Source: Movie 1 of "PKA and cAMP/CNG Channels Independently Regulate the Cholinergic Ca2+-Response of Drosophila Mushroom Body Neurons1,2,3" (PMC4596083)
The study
The authors image calcium in the mushroom bodies of living adult flies, through a window cut in the head, and alter the cAMP pathway with genes or drugs.

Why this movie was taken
It sets two drug conditions side by side. Left ("Nicotine evoked"): control Canton-S fly given nicotine, which acts on acetylcholine receptors (25 µM for 1 min in the methods). Right ("IBMX spontaneous"): fly given IBMX, which blocks the enzyme that degrades cAMP (200 µM in the methods), recorded without nicotine. GFP-aequorin, driven by OK107-GAL4 in most mushroom body neurons (Kenyon cells), emits light when calcium rises. Dots are detected photons in pseudocolour (2-6 photons per pixel; colour order not stated). The whole structure, calyx/cell bodies and lobes, is in view, but the movie does not label the parts. Each frame sums 1 s of light and is shifted by 250 ms; playback 25 frames/s. Clock in seconds; its zero point is not stated. No scale bar.

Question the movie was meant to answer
Where and when is light emitted in the mushroom bodies under each drug, and do the two patterns differ?

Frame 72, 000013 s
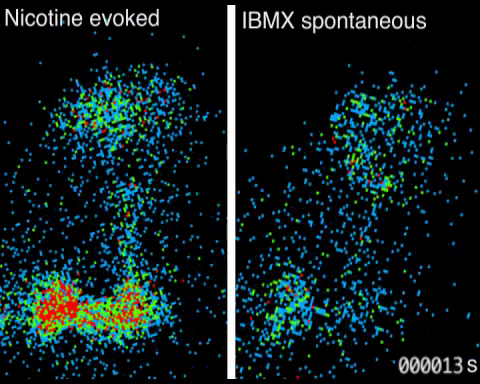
Kenyon cells, the intrinsic neurons of the mushroom body, carry odour information and store memories. Their cell bodies and dendrites lie at the calyx, where projection neurons release acetylcholine; their axons bundle into the peduncle and branch into the lobes, where they contact output neurons and receive dopamine. Dopamine receptors and calcium tune adenylyl cyclase, and phosphodiesterases such as Dunce degrade the cAMP. Nicotine opens acetylcholine receptor channels directly, depolarising the cells and admitting calcium, partly through voltage-gated channels. IBMX instead lets cAMP build up, so the test is whether calcium then rises without a cholinergic stimulus, and in which compartments.

The nicotine-treated Kenyon cells are almost dark before clock zero. GFP-aequorin emission rises first in the probable calyx/cell-body region (from about 3 s, levelling near 9 s), then along the peduncle (peak 11 s), in the lobe focus where the peduncle arrives (12 s) and in the farther focus (13 s). Dendrites leading axons fits cholinergic drive at the calyx, but a lag of about 4 s at half-rise is far longer than spike travel, so drug penetration or slowly building axonal calcium entry probably sets it. The calyx region dips until 12 s and is now rising again.

The IBMX-treated cells, without nicotine, produce the stronger event. From 4 to 7 s their emission grows nearly a hundredfold, filling calyx, cell bodies and much of the peduncle, with about three times the high-count pixels nicotine reaches. It recedes there while the nearer lobe focus peaks at 11 s and the farther one at 13 s. This is a coordinated calyx-to-lobe calcium rise, about a third of its peak extent by now; the movie does not report whether cAMP triggered it.

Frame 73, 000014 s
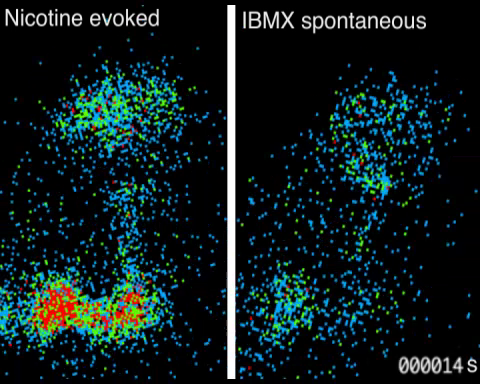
The nicotine-treated Kenyon cells are just past peak calcium in the peduncle and nearer lobe focus, while a second rise builds around the calyx/cell bodies. That region emits more again, continuing the climb that began near 12 s, mostly on the side away from the peduncle, where cell bodies probably lie. Calcium may be loading cell bodies after dendrites, though that is a guess. The farther lobe focus stays near its maximum, so entry still keeps pace with pumping there. Photons also gather beyond that focus at the edge of view, perhaps from the opposite mushroom body. Successive windows share three quarters of their photons, so the trend, not this single step, carries the evidence.

The IBMX-treated cells are in the falling phase of their large calcium transient. The cluster where the calyx region meets the peduncle and the lobe patch are remnants of that event rather than resting emission, because both places were nearly dark before it. The farther lobe has only just peaked, so its axons are losing calcium later than the dendrites and cell bodies did.

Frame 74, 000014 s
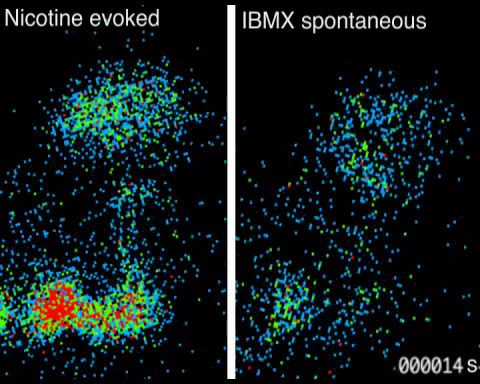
The nicotine-treated Kenyon cells continue to raise calcium around the calyx/cell bodies while their axons begin to lose it. The calyx/cell-body region emits more, the lobe focus where the peduncle arrives has fewer high-count pixels, and the peduncle thins, whereas the farther focus stays densely emitting. Calcium removal or channel desensitisation may be overtaking entry in the nearer axons. Aequorin is also used up as it emits, so a local fall need not mean calcium fell first; consumption cannot, however, explain the rise at the calyx, so the compartments are truly diverging. The source at the edge of view is unchanged within noise.

The IBMX-treated cells keep losing calcium after their transient. The calyx region, the calyx-peduncle junction and the lobe patch all thin, each more slowly than it rose. This is an ordered decline from a rise that spanned the neurons, not local flicker, though what ends it (pumping, the end of a firing burst or reporter consumption) is not visible.

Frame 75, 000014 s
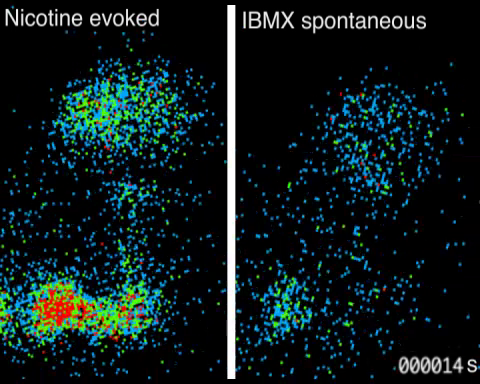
The nicotine-treated Kenyon cells are losing calcium signal in the peduncle and nearer lobe focus while calcium still climbs around the calyx/cell bodies. The farther lobe focus keeps its extent with slightly fewer high-count pixels, so it is probably just past its peak. The order of decline in the axons, peduncle first and farther lobe last, repeats the order in which they rose, as expected if each segment runs a similar rise and fall with a delay. The calyx region breaks that order with its second rise, so renewed entry or a second group of sites, perhaps cell bodies, must be adding calcium there.

The IBMX-treated cells emit less across the calyx/cell-body region, its junction with the peduncle and the lobe area near the peduncle's end, while the compact farther patch persists. The farther lobe was also the last to rise, so its later fall fits the same delayed sequence. No second calyx rise appears under IBMX.

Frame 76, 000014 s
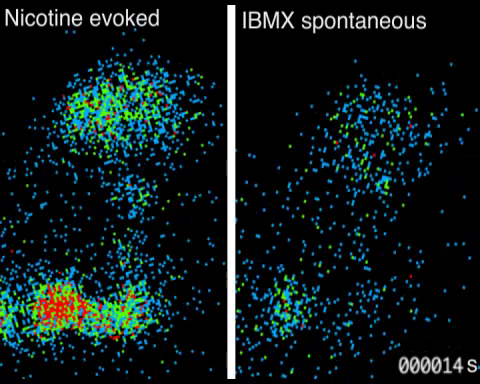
The nicotine-treated Kenyon cells are drifting apart by compartment: calcium keeps rising around the calyx/cell bodies while the axons lose it. The calyx/cell-body region has gained about a quarter in extent since 13 s and now nears its maximum, while the lobe focus nearest the peduncle has fewer high-count pixels and the middle of the peduncle is sparser. The farther focus largely holds. The calyx contains the dendrites that receive cholinergic input, so nicotine could be sustaining calcium entry there while removal or aequorin consumption gains ground in the axons. Slow loading of cell bodies would look similar, and the light does lie farther from the peduncle than in the first calyx rise.

The IBMX-treated cells thin further in the calyx/cell-body region, leaving a small knot near its junction with the peduncle, and the compact lobe patch persists. The spontaneous transient goes on waning in dendrites and cell bodies first and in the farther lobe last, with no compartment newly recruited.

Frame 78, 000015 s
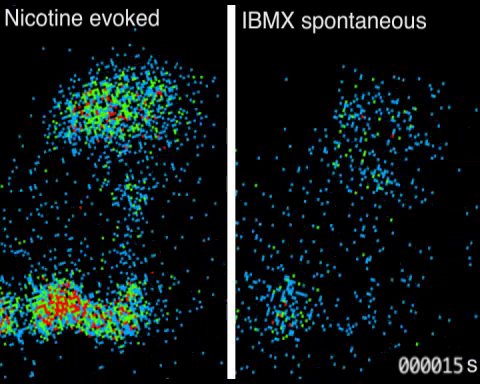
The nicotine-treated Kenyon cells reach the top of their second calyx/cell-body rise while their lobes decline. The calyx/cell-body region stays within a few per cent of its greatest extent and gains high-count pixels, whereas the farther lobe focus loses them, the nearer one narrows and the lower peduncle thins. Calcium entry or slow clearance therefore still holds the dendrites and cell bodies up as extrusion gains in the axons. Receptor desensitisation everywhere would not predict this split unless cell bodies simply clear slowly. The source at the edge of view also stays near its maximum and gains high-count pixels; if it is the opposite mushroom body, its lobe peaks about two seconds after the farther focus here.

The IBMX-treated cells keep fading: the calyx region thins, the knot near the peduncle loosens into scattered photons, and the lobe patch becomes more diffuse. Their transient is ending in every compartment, without the calyx plateau seen under nicotine.

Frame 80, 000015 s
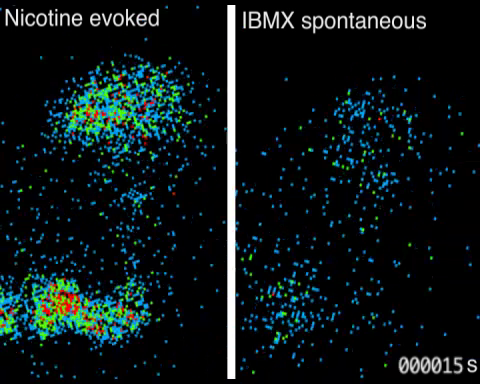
The nicotine-treated Kenyon cells continue to lose calcium signal along their axons, while the calyx/cell-body region holds its plateau. The peduncle thins to a few scattered photons, the lobe focus where it enters loses about a fifth of its extent, and the farther focus keeps a smaller high-count core. The calyx region stays dense and gains high-count pixels. Continued cholinergic drive at the dendrites, with weaker spread or faster calcium clearance in the axons, would probably produce this, as would slow emptying of cell bodies. Aequorin consumption is a weaker explanation for the split: the fraction used depends on calcium level, and the calyx shows no loss despite its longer emission.

The IBMX-treated cells keep fading quickly. The calyx region and the farther lobe patch each lose about a quarter of their extent in half a second, leaving sparse clusters. No wave or renewed rise interrupts the decay, so calcium removal now dominates in dendrites, cell bodies and lobes alike.

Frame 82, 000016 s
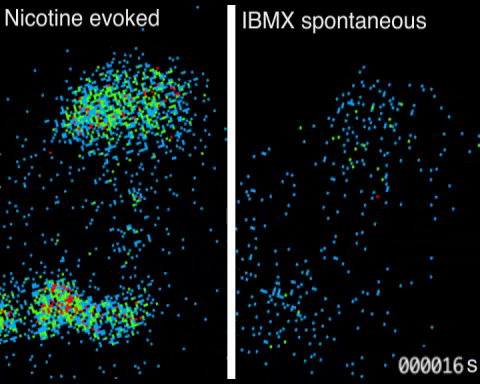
The nicotine-treated Kenyon cells go on losing calcium from their lobes, where removal by pumps and exchangers has probably overtaken entry through receptors and voltage-gated channels. The farther lobe focus keeps only a reduced core of high-count pixels, the nearer one becomes sparser, and the edge source, possibly the opposite lobe, begins to dim. The calyx/cell-body region loses some high-count pixels but keeps its full extent, so a calcium fall there is not yet established. Aequorin light rises over several orders of magnitude with calcium (PMC7660078), so a modest calcium fall could produce the lobe drop; receptor desensitisation or reporter consumption could contribute.

The IBMX-treated cells fade further. The calyx/cell-body clusters thin by about a fifth and the lobe patch by about two fifths, so the farther lobe, last to rise and slowest to start falling, is now catching up. The end of the spontaneous transient thus reaches both ends of the neurons; cAMP's role is not tested by these frames.

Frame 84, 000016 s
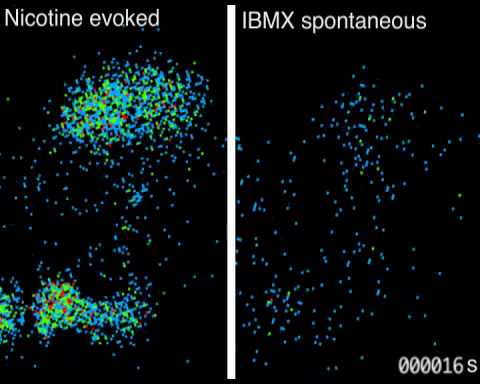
The nicotine-treated Kenyon cells are clearing calcium faster from their axons than from the calyx/cell-body region. Emission thins in the lobe focus nearest the peduncle, in the bridge and along the lower peduncle, and the farther focus contracts to a tighter core. The calyx/cell-body region stays about as dense over its full extent. Thin axons have much membrane per volume, so pumps and exchangers can empty them quickly, while cell bodies usually clear more slowly and dendrites may still receive cholinergic drive. Which of these dominates is a guess. Aequorin consumption could contribute if calcium was highest in the axons.

The IBMX-treated cells lose about another fifth of their calyx/cell-body light and a third of the lobe patch, with little sign of a peduncle. Calcium is returning toward rest but is not there: the mushroom body still gives about a hundred times more photons than in the quiet seconds before the transient. No new spontaneous rise begins.

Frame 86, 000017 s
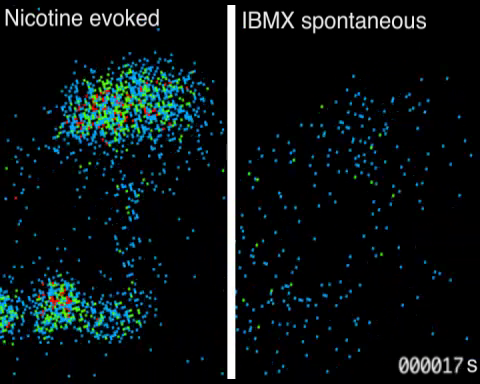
The nicotine-treated Kenyon cells continue to lose calcium signal in the lobes while the calyx/cell-body region holds. The lobe focus nearest the peduncle and the bridge become sparser, and the farther focus shrinks around a small high-count core, whereas the calyx region keeps its extent and its high-count pixels. The peduncle gives few photons and does not change beyond noise. The divergence therefore lies between the lobes' synaptic branches and the dendrites and cell bodies. Closing of local calcium channels or stronger extrusion in the branches could produce it, and so could aequorin consumption, since the lobes held the highest photon counts.

The IBMX-treated cells have lost their compact lobe patch into general scatter, while a loose cluster remains near the calyx. Calcium is still falling from the transient and remains well above the level before it, with no new spontaneous rise in either compartment.

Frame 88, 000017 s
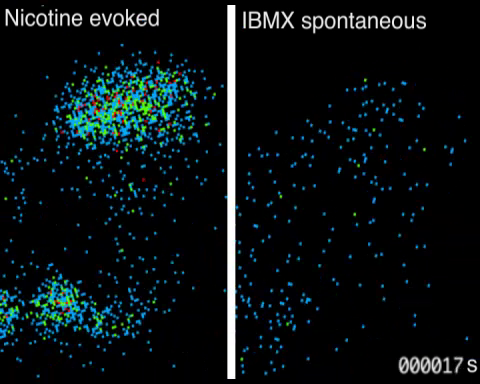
The nicotine-treated Kenyon cells are now losing calcium signal along the whole axonal path, from peduncle to lobes. The peduncle breaks up into scattered photons, the lobe focus nearest it loses about a third of its extent and becomes a loose arc, and the farther focus keeps few high-count pixels. The edge source dims too. The calyx/cell-body region keeps its extent but becomes slightly sparser, so calcium is probably beginning to fall there too, later and more slowly. Slower clearance from cell bodies or remaining cholinergic drive on the dendrites could explain the lag, and receptor desensitisation the overall decline; aequorin consumption remains an alternative.

The IBMX-treated cells fade only slightly. The loose calyx cluster spreads into scatter, and a loose grouping remains near the lobes. Their calcium is still above the pre-transient level, and no new spontaneous rise begins.

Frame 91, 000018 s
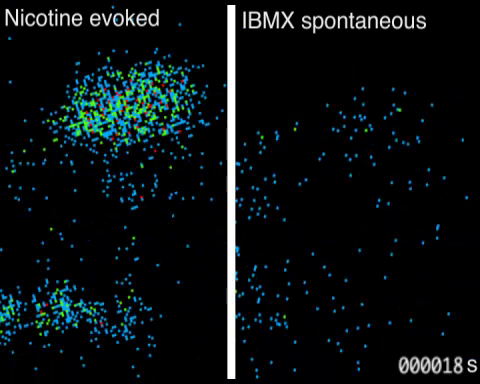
The nicotine-treated Kenyon cells are now losing calcium around their dendrites and cell bodies as well, though far more slowly than from their axons. The calyx/cell-body region keeps its outline but thins by nearly a tenth and loses high-count pixels, while the farther lobe focus loses about a third of its extent and its compact core. The nearer focus stays loose, and only a small photon cluster below the calyx still marks the peduncle. A fall that starts in the axons and reaches the calyx region seconds later could come from receptor desensitisation with slow clearance from cell bodies, or from fading direct cholinergic drive there; both are guesses. Greater aequorin consumption in the lobes is not excluded.

The IBMX-treated cells thin further in the calyx region. Photons now gather as much along the edge of view on the lobe side, perhaps from the opposite mushroom body, so the late light is not confined to the calyx. No new spontaneous rise begins.

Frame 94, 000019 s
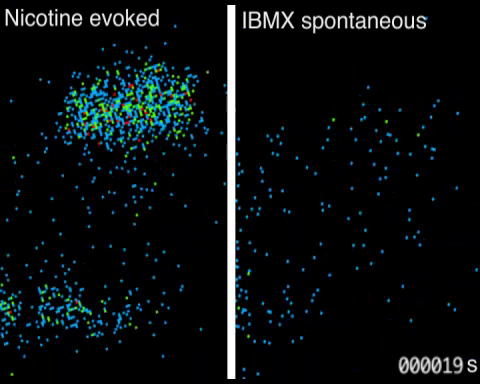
The nicotine-treated Kenyon cells go on losing calcium around their dendrites and cell bodies, well after the axonal decline began. The calyx/cell-body region emits about a tenth less and loses its flank extension, though it remains by far the strongest source. The photon cluster just below it disperses, and the lobe focus beyond the bridge thins into a loose group. A delayed fall throughout the neuron fits receptor desensitisation, with slow clearance from cell bodies explaining the lag. Fading direct cholinergic drive or aequorin consumption would look similar.

The IBMX-treated cells lose the last clear cluster near the calyx, leaving diffuse scatter and a weak grouping along the edge of view on the lobe side. Calcium in the dendrites and cell bodies is approaching, but has not reached, its level before the transient; no compartment starts a new spontaneous rise.

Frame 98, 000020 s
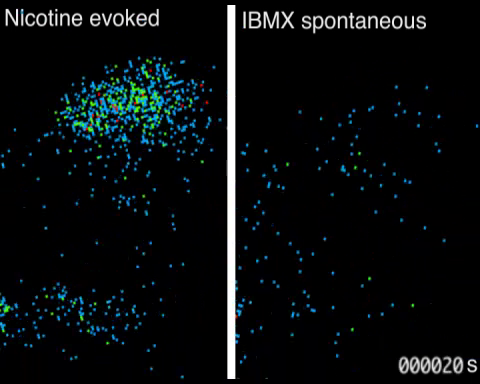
The nicotine-treated Kenyon cells lose calcium signal around their dendrites and cell bodies more quickly now. The calyx/cell-body region drops by about 15 per cent in a second, across its whole width and, if anything, slightly more on the flank toward the edge source. High-count pixels fall by nearly half. A loss shared across the region argues for one process, extrusion overtaking entry, rather than separate groups of Kenyon cells switching off. The lobes fade further into a loose band, and the edge source keeps only a small cluster. A few photons still gather below the calyx in a window that should share almost none with the last, so weak emission from the upper peduncle probably persists.

The IBMX-treated cells also keep declining: the calyx keeps loosely grouped photons, too few to mark a new spontaneous rise, and the lobe side becomes sparser. Total emission is still tens of times that before the transient.

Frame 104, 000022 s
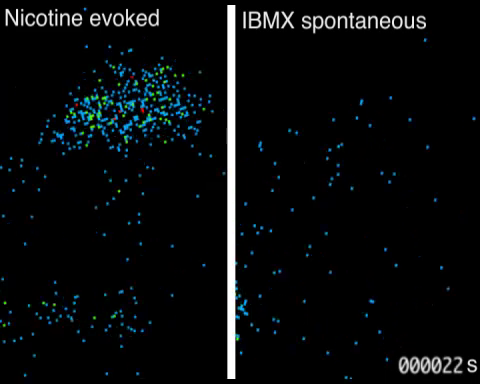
The nicotine-treated Kenyon cells lose about a third of the remaining calcium signal in the calyx/cell-body region. Its dense centre breaks up, high-count pixels become fewer and more scattered, and the zone just beneath it nearly empties. Centre and flanks drop alike, so a shared decline, with entry through acetylcholine receptors and voltage-gated channels falling behind extrusion, fits better than separate groups of cells clearing at different rates. The upper peduncle disperses, the lobe band splits into sparse groups, and the edge source loses its cluster. Late emission therefore comes mostly from cell bodies and dendrites, though aequorin consumption still cannot be separated from calcium clearance.

The IBMX-treated cells thin further around the calyx, but a small cluster persists at the edge of view on the lobe side, across windows that share no photons, and now rivals the calyx. It could be the late tail of the transient in a lobe of the opposite mushroom body, which would continue the order of calyx first and lobes last. Steady weak emission is also possible; it does not spread.

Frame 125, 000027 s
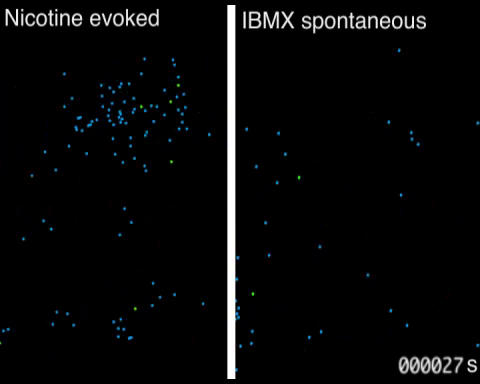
The nicotine-treated Kenyon cells are now clearing most of the remaining calcium from their dendrites and cell bodies. The calyx/cell-body region falls steadily over about five seconds to loose scatter, and its highest-count pixels vanish. No part of it consistently holds out, which supports a shared decline. Because aequorin light rises steeply with calcium, this roughly fourfold drop may reflect only about a halving of calcium. The response began within about three seconds of clock zero, so zero probably marks nicotine's arrival; the one-minute application would then still be under way, which favours receptor desensitisation over drug washout. Aequorin consumption remains possible. The lobes shrink to a few small photon groups and the peduncle is barely traceable.

The IBMX-treated cells lose almost three quarters of their remaining light. The cluster at the edge of view weakens but keeps reappearing in place, as a slowly ending lobe signal or steady weak emission would; no new spontaneous rise starts.

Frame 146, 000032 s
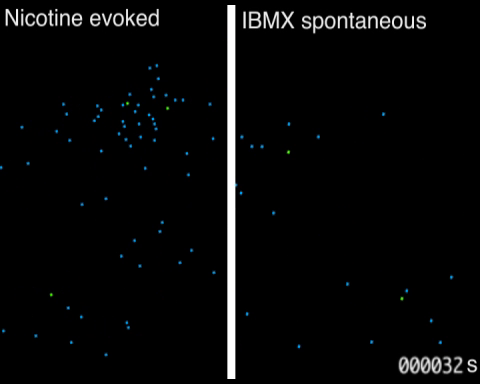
The nicotine-treated Kenyon cells are still clearing extra calcium from dendrites and cell bodies, but more slowly. The calyx/cell-body region's photons roughly halve over about five seconds, compared with a fourfold loss over the same time before, and change little in the last two. Detector background does not cause this slowing, because the region was almost dark before the response. Extrusion should slow as calcium nears rest; aequorin consumption would slow too as calcium falls, so the slowing does not separate them. A little residual entry through receptors that desensitise incompletely is another possibility. The small lobe groups dissolve into a few photons and the peduncle is no longer traceable, so axonal calcium is near rest while the calyx region remains clearly above its starting level.

The IBMX-treated cells lose the edge cluster partway through, and it does not return, so steady resting emission there is now unlikely; the last local signal of the transient has probably ended. A loose gathering near the calyx is within flicker, and no new spontaneous rise is evident.

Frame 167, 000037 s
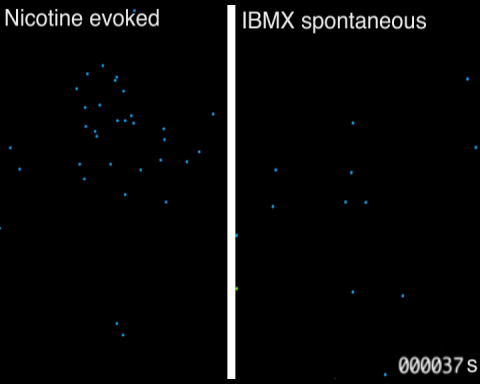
The nicotine-treated Kenyon cells are ending their response, with little extra calcium left even around dendrites and cell bodies. The calyx/cell-body region falls to roughly half within about two seconds, then flickers without a clear further fall or recovery, and it has no high-count pixels at the end. Photons still gather loosely there, so this compartment stays above rest. The lobes give only a few photons and no traceable peduncle, though they were empty before the response, so a trace of axonal signal probably remains. Losing half in about five seconds is similar to the interval before, and pumping, waning receptor drive or aequorin consumption would fit equally well.

The IBMX-treated cells fall at once to a handful of scattered photons, and the loose gathering near the calyx does not persist. The few extra photons at the end are spread out and within flicker, so no second spontaneous rise has begun; the strong event early in the recording remains the only one.

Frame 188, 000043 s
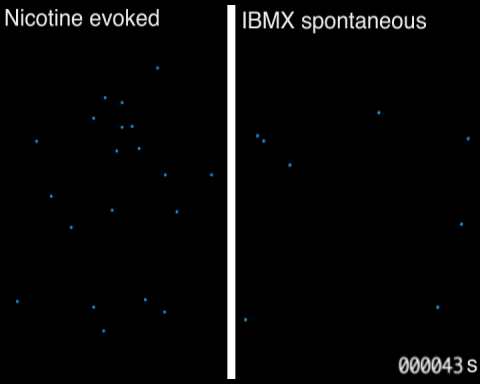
The nicotine-treated Kenyon cells are settling toward resting calcium, with a weak remainder around their dendrites and cell bodies. The calyx/cell-body region drops within the first second or so, then flickers at a low level with a brief partial rebound, and ends at about half its starting count. It still gathers far more photons than it did before nicotine acted, so a little calcium entry or slow clearance probably persists there. Small photon groups also recur near the lobes in windows that share no photons; a trace of axonal signal remains, too weak to count as a renewed response.

The IBMX-treated cells show only a few photons per window, without stable grouping in any compartment, and one short-lived scatter of more photons near 42 s. Their average is still about three times the pre-transient level, so calcium is close to rest but may not be fully there. If cAMP build-up does trigger such transients, it does so as separate events rather than by holding calcium up.

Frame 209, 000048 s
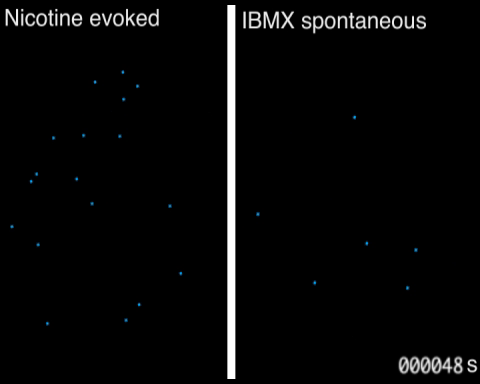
The nicotine-treated Kenyon cells are still drifting slowly toward resting calcium rather than sitting at a floor. The calyx/cell-body region averages about a quarter fewer photons than over the previous five seconds, a much slower loss than the earlier halvings, and it remains well above its nearly empty state before nicotine acted. Resting emission from reporter-rich tissue therefore does not account for it; incomplete desensitisation of acetylcholine receptors or slow extrusion from cell bodies would. Near the lobes one small knot forms early and disperses, but a few photons per window continue where there were none before the response, so a faint axonal remainder is still likely.

The IBMX-treated cells stay quiet, with a few scattered photons per window, once nearly none, and no repeated grouping. No second spontaneous rise begins, so cAMP build-up is not keeping calcium continuously high; how often it might trigger such events remains open.

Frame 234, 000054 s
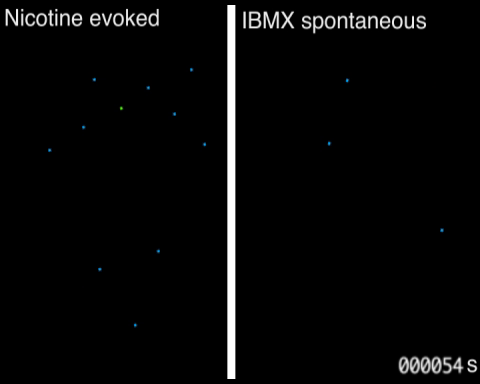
The nicotine-treated Kenyon cells are very near rest, with a last small residue around the calyx/cell bodies. Photon counts swing between about three and twenty per window, and the average falls a little further; the brief high near 50 s is spread across the field rather than gathered in the calyx or lobes, unlike a renewed response. The calyx/cell-body region still gives several photons per window where it gave almost none before nicotine acted, so a trace of raised calcium probably persists there almost a minute after the start. The single higher-count pixel in that region now is one isolated point, too little to show local reactivation. The peduncle and lobes form no repeatable pattern.

The IBMX-treated cells have returned to their pre-transient level, with zero to seven scattered photons per window and no recruitment of calyx or lobes. They recover fully from a stronger event while IBMX is presumably still present, so the transient ends by itself. A second event would need a longer watch.

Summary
Kenyon cells receive acetylcholine in the calyx and send axons through the peduncle to the lobes. Nicotine opens their receptor channels, so calcium enters, partly through voltage-gated channels, until closure, desensitisation and pumping reverse the rise. IBMX instead lets cAMP build up.

Both preparations are almost dark until clock zero. Nicotine-treated cells light first around the calyx/cell bodies (from about 3 s, first maximum 9 s), then the peduncle (11 s), nearer lobe focus (12 s) and farther focus (13 s). A second, larger calyx/cell-body rise peaks at 15 s while the lobes fade. That region declines from about 17 s, halves by 21-22 s, reaches a tenth near 27 s and leaves a weak residue to 58 s.

IBMX-treated cells, without nicotine, rise from about 4 s to a peak near 7 s in calyx, cell bodies and peduncle, exceeding nicotine's peak in extent and high-count pixels. The lobes peak at 11-13 s, total emission falls to a tenth by 16-17 s, and the cells return to their earlier quiet level by about 50 s, with no second event to 58 s.

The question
Largely answered for these recordings. Under both drugs light spreads from calyx/cell bodies through the peduncle to the lobes. The patterns differ: IBMX gives one abrupt event, strongest in the calyx and peduncle (7 s) and weaker in the lobes, with the calyx fading before the farther lobe. Nicotine rises more gradually, is strongest in the lobes (13 s), and adds a calyx phase that outlasts them (15-27 s). With one recording per drug and no untreated spontaneous recording, the movie cannot show that IBMX or cAMP caused the event, or how often it recurs.

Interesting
1. Calyx leads lobes by seconds under both drugs, far too slowly for spike travel. Earlier work found nicotine responses insensitive to tetrodotoxin (PMC1803028), so slow drug arrival or calcium release may set the delay. The shared order is clear, the cause uncertain; faster GCaMP imaging along single axons, with thapsigargin or calcium-channel blockers, would test it.

2. Nicotine's second calyx-region rise lies farther from the peduncle than the first, and IBMX shows none. It may be cell bodies loading after dendrites. Moderate confidence; compartment-targeted GCaMP, which is not consumed, would separate them.

3. The IBMX event is large, whole-neuron and self-ending. In the paper's other movies, constitutively active PKA enlarges and prolongs the nicotine response and cngc RNAi greatly reduces it, so the cAMP pathway might amplify calcium entry. That remains a guess for IBMX; untreated recordings, PKA inhibition, cngc RNAi and nicotinic blockers under IBMX would test it.

